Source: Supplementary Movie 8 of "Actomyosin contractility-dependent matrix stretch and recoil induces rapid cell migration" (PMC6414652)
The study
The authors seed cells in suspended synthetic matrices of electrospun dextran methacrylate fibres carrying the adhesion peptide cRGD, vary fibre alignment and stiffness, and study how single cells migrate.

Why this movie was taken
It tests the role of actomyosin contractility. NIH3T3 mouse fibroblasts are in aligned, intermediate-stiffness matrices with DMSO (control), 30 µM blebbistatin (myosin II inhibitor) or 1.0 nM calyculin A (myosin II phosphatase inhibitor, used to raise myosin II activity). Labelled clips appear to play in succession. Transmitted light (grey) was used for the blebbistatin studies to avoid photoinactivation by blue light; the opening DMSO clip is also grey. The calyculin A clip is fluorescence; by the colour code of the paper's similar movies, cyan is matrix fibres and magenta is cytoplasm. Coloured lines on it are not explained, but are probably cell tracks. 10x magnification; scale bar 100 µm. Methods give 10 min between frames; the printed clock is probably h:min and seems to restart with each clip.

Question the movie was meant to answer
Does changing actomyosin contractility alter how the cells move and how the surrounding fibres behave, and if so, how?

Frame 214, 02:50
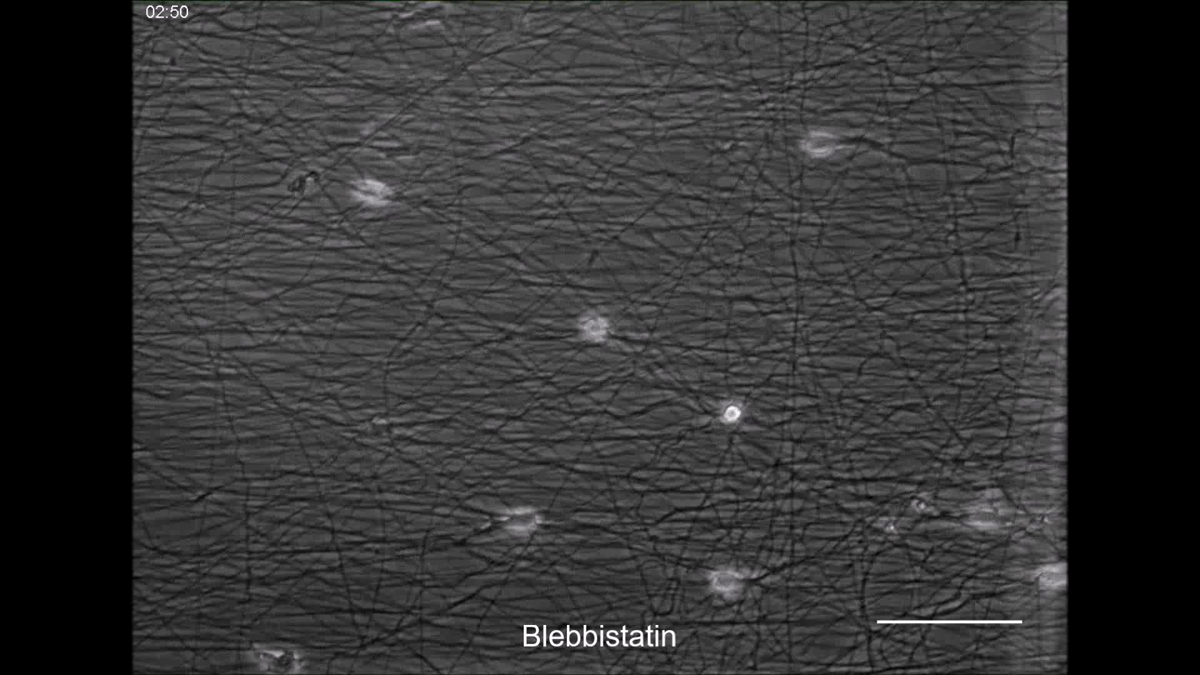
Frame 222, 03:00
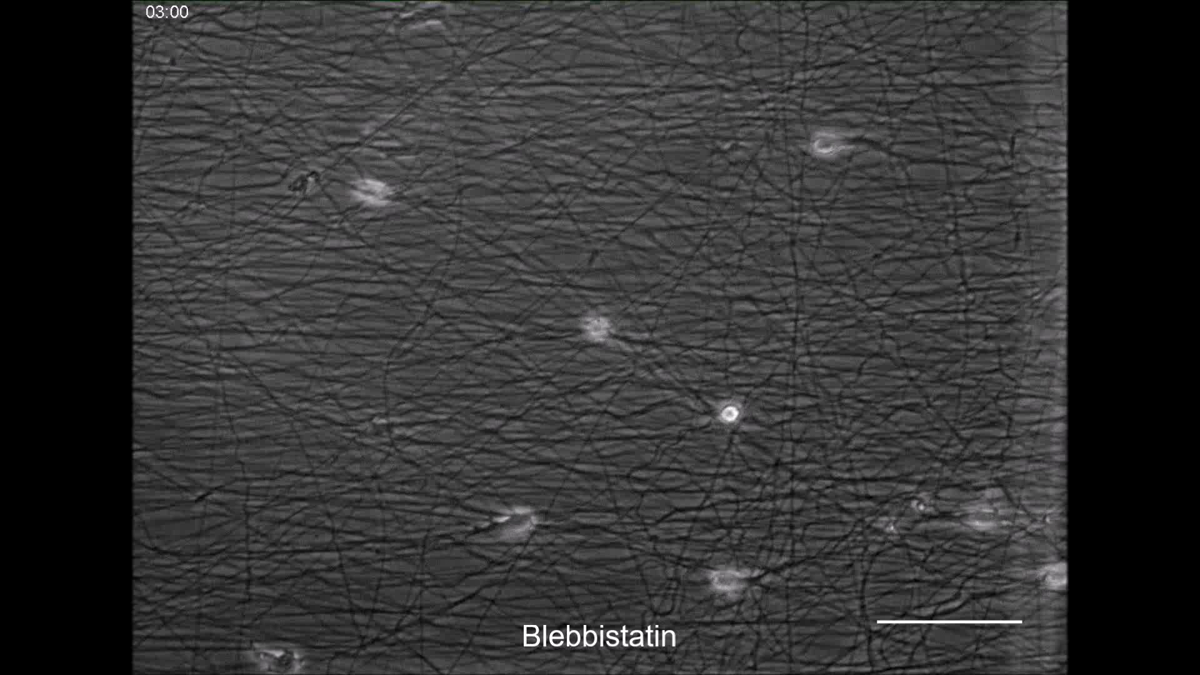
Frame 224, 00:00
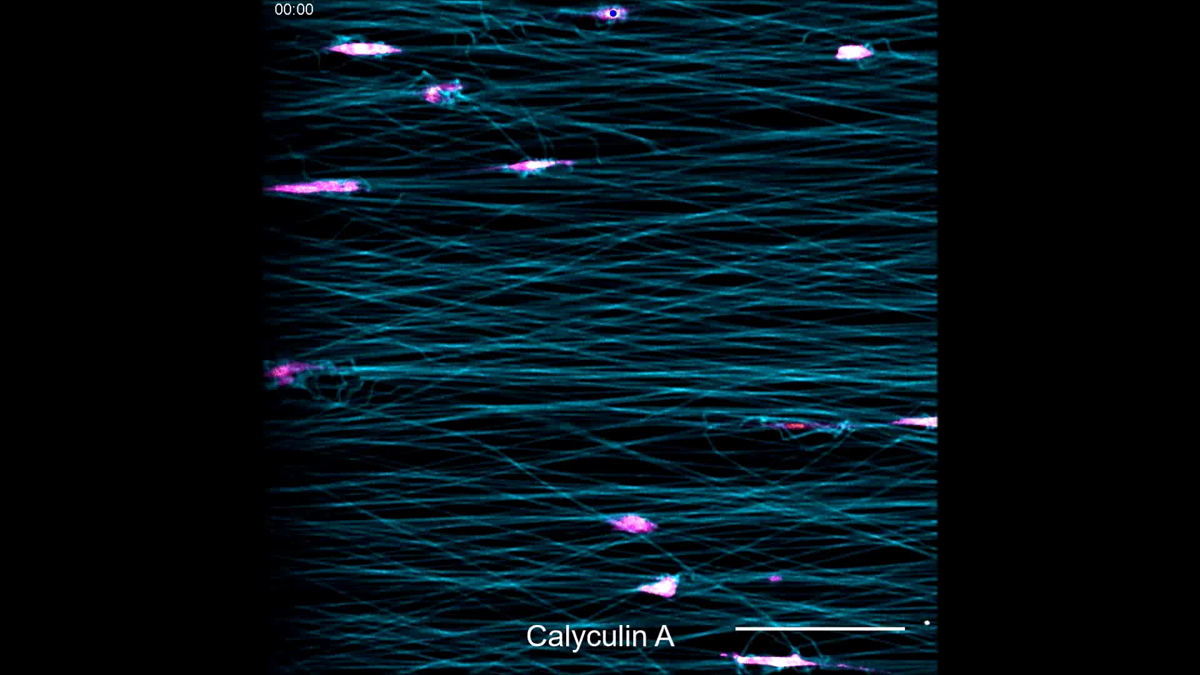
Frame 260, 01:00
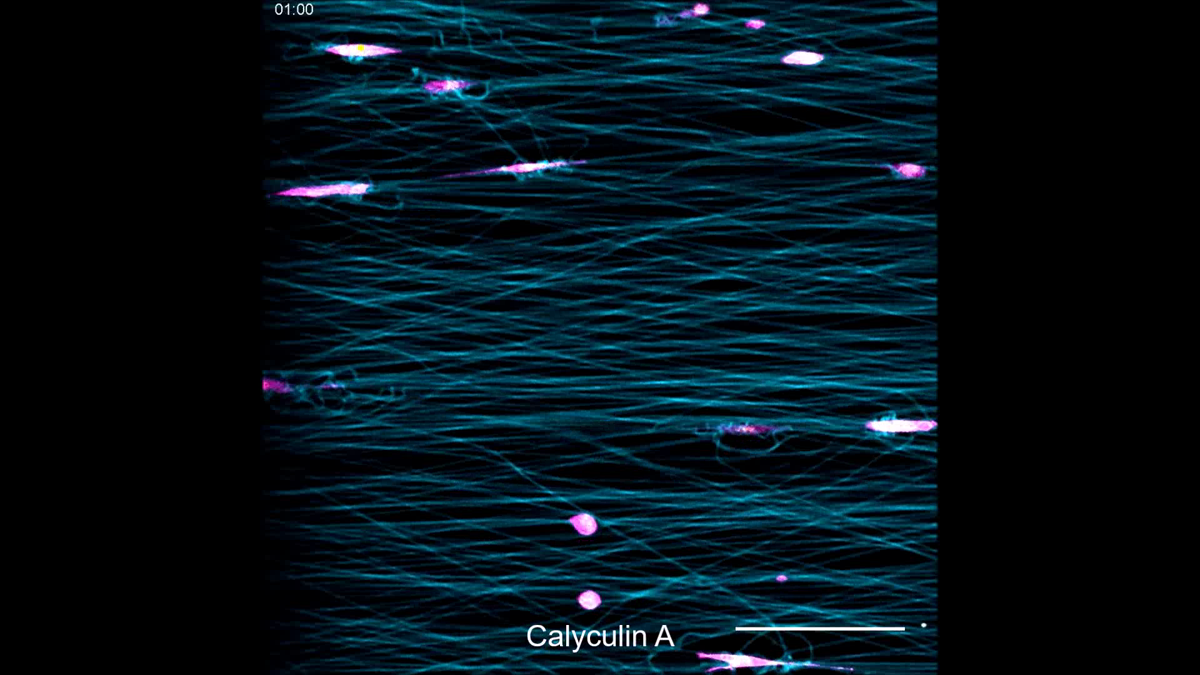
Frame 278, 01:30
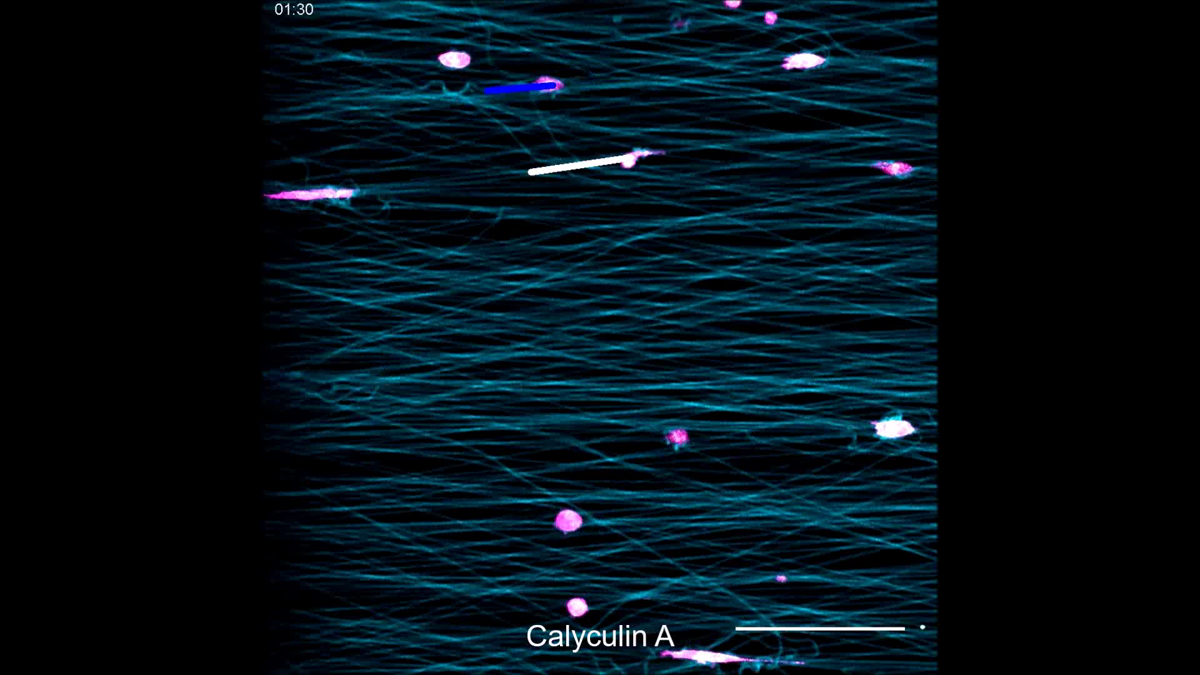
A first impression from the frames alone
Releases run through neighbouring cells in one direction, like a small avalanche. Seen: the bright spindle springs by 01:10 and the curl-bearing cell shifts about 20 µm the same way. By 01:30 that neighbour and the spindle below it, joined by oblique strands, have both sprung in the same direction. The left-edge cell also leaves and its curls slacken between 01:10 and 01:30. Known: cells pulling on one fibre network share load, so losing one puller redistributes force. Inference: one failed grip may load or unload a neighbour enough to release it, so springs may not be independent. The DMSO clip has a similar candidate: the right-edge release at 00:50-01:00 is followed by the upper-left release at 01:10. With few cells and 10 min steps, coincidence remains possible.

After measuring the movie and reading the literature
Neighbouring cells spring in turn; chain reaction unproven
In one clip, when a drug-treated fibroblast snapped loose the fibres around it shifted and one neighbour moved about 20 µm with them, and that neighbour and a cell tied to it snapped loose 10-20 minutes later, but one such sequence, seen every 10 minutes, cannot show that the first snap caused the others.

The test that matters, whether one cell's release changes its neighbour's chance of releasing, could not be run: the claim rests on one sequence of three cells at 10-minute steps.

A fibroblast gripping springy aligned fibres can pull them taut, lose its rear grip and be flung forward. The source paper describes this cell by cell. The first reader asked whether one release sets off the next.

The sequence is largely real. In the calyculin A clip, ten distinct images, the bright upper-left spindle jumped 48 µm right at 01:00-01:10. The curl-bearing cell 55 µm away moved 20 µm the same way. Fibres moved most near the jumping cell and hardly at all about 70 µm below, and the lower field was almost still. The simplest inference is that the mat carried the neighbour. After a quiet step, the curl cell and the lower spindle both sprang right by 01:30.

Several measurements weaken an avalanche. The neighbour had already moved 21 pixels before the first spring. The distance to the strand-linked spindle shrank from 68 to 59 µm, so that visible link was not obviously stretched. The left-edge cell slid out gradually. The DMSO example pairs a leftward with a rightward spring about 700 pixels apart. In Movie 1 the one coincident pair sprang in opposite directions.

Other measurements go against my own reading. Three of four close pairs released within two steps, though shuffling gives p=0.15. The tests that found no coupling missed nearly all simulated cascades, so their silence means little. Nor do releases pile up late in the clip, as a simple drug-time explanation would predict: four in the first four intervals, five in the last four. All seven tabulated cells follow an upper-right, lower-left split, p=0.057 after the split was chosen, while an untabulated upper-right cell drifted left.

The paper's plots neither show nor exclude coupling. Figures 3, 4 and 5 and Supplementary Figure 9 treat cells singly; the last shows that jumps of this size are ordinary under calyculin A. The same laboratory later showed force passing through these fibres to neighbouring endothelial cells, and passive dragging is a recognised confounder.

What is seen: a recoil, a fibre displacement field, one neighbour moved with it, and two later releases. What is untested: cause, strand load and order. I put triggering at about 14%; mechanical carry with otherwise independent releases is the better account, for this clip only.

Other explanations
(a) Cascade: yellow's release triggered the later two. About 15%. For: neighbour displaced, then release within 10-20 min, same direction; fibres behind the curl cell moved 2-10 px while it moved 34, so rear strands may have lengthened (inference). Against: it moved before the first spring; quiet step; visible link shortened.
(b) Curl cell and lower spindle released as a linked pair, not triggered by yellow. Part of the 80%; cannot be separated from coincidence. For: same step, 58 µm apart, strands. Against: any two of three cells share a step 31% of the time by chance.
(c) Direction set by each cell's polarity or by regional tension. Four upper cells went right, three lower left; p=0.057 after choosing the split. The upper-right bright cell drifted left (852 to 802), against a regional rule. The paper says recoil mostly follows prior migration; the curl cell was moving right beforehand.
(d) Drift or overlay artefact: about 1%. Lower field nearly still; cells themselves move in overlays.
(e) Late drug-driven detachment: cells do round after release and Methods describe rounding beyond 2 h of treatment, but event counts do not rise with time. Remaining few percent for something else.

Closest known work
Nearest opened: PMC10797481 (same laboratory, passages). Same: forces carried through the same fibre material to neighbouring cells, strain fields measurable 200 µm away. Differs: endothelial cells, sustained pulling and directed extension, not release. Left as new: only whether a sudden release affects a neighbour's release, which is unproven here.
PMC6414652 (source, opened): same recoil and fibre displacement, treated cell by cell.
PMC6478854 (opened, passages): contracting fibroblasts or microneedles move collagen and attract macrophages, with tracks corrected for passive bead dragging. Differs: cell type, attraction not release.
PMC10400639 (not opened, abstract): cell-cell coupling inferred from correlated matrix fluctuations.
PMC8932575 (not opened, abstract): rearrangement avalanches in epithelial models; different phenomenon.
Seven searches returned no paper on release cascades between fibre-linked single cells.

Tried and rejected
Stage drift: rejected by fibre block matching. Event clustering: none. Neighbour-lag shuffles at 90, 130, 180 µm and nearest neighbour: not significant, positive controls nearly all missed; even a hand-made perfect pattern of two synchronous trios gave p=0.09 in one variant. Direction: 9 of 9 neighbour pairs agree, but this is the upper/lower split of seven cells, post hoc p=0.057. DMSO candidate: rejected as a same-direction case. Late-drug pile-up: not supported by counts. Event list compiled by hand from overlays and tracks; two of the nine events are second events of the same cells, and left-edge, right-edge and upper-right cells were left out of the statistics, so counts are approximate.

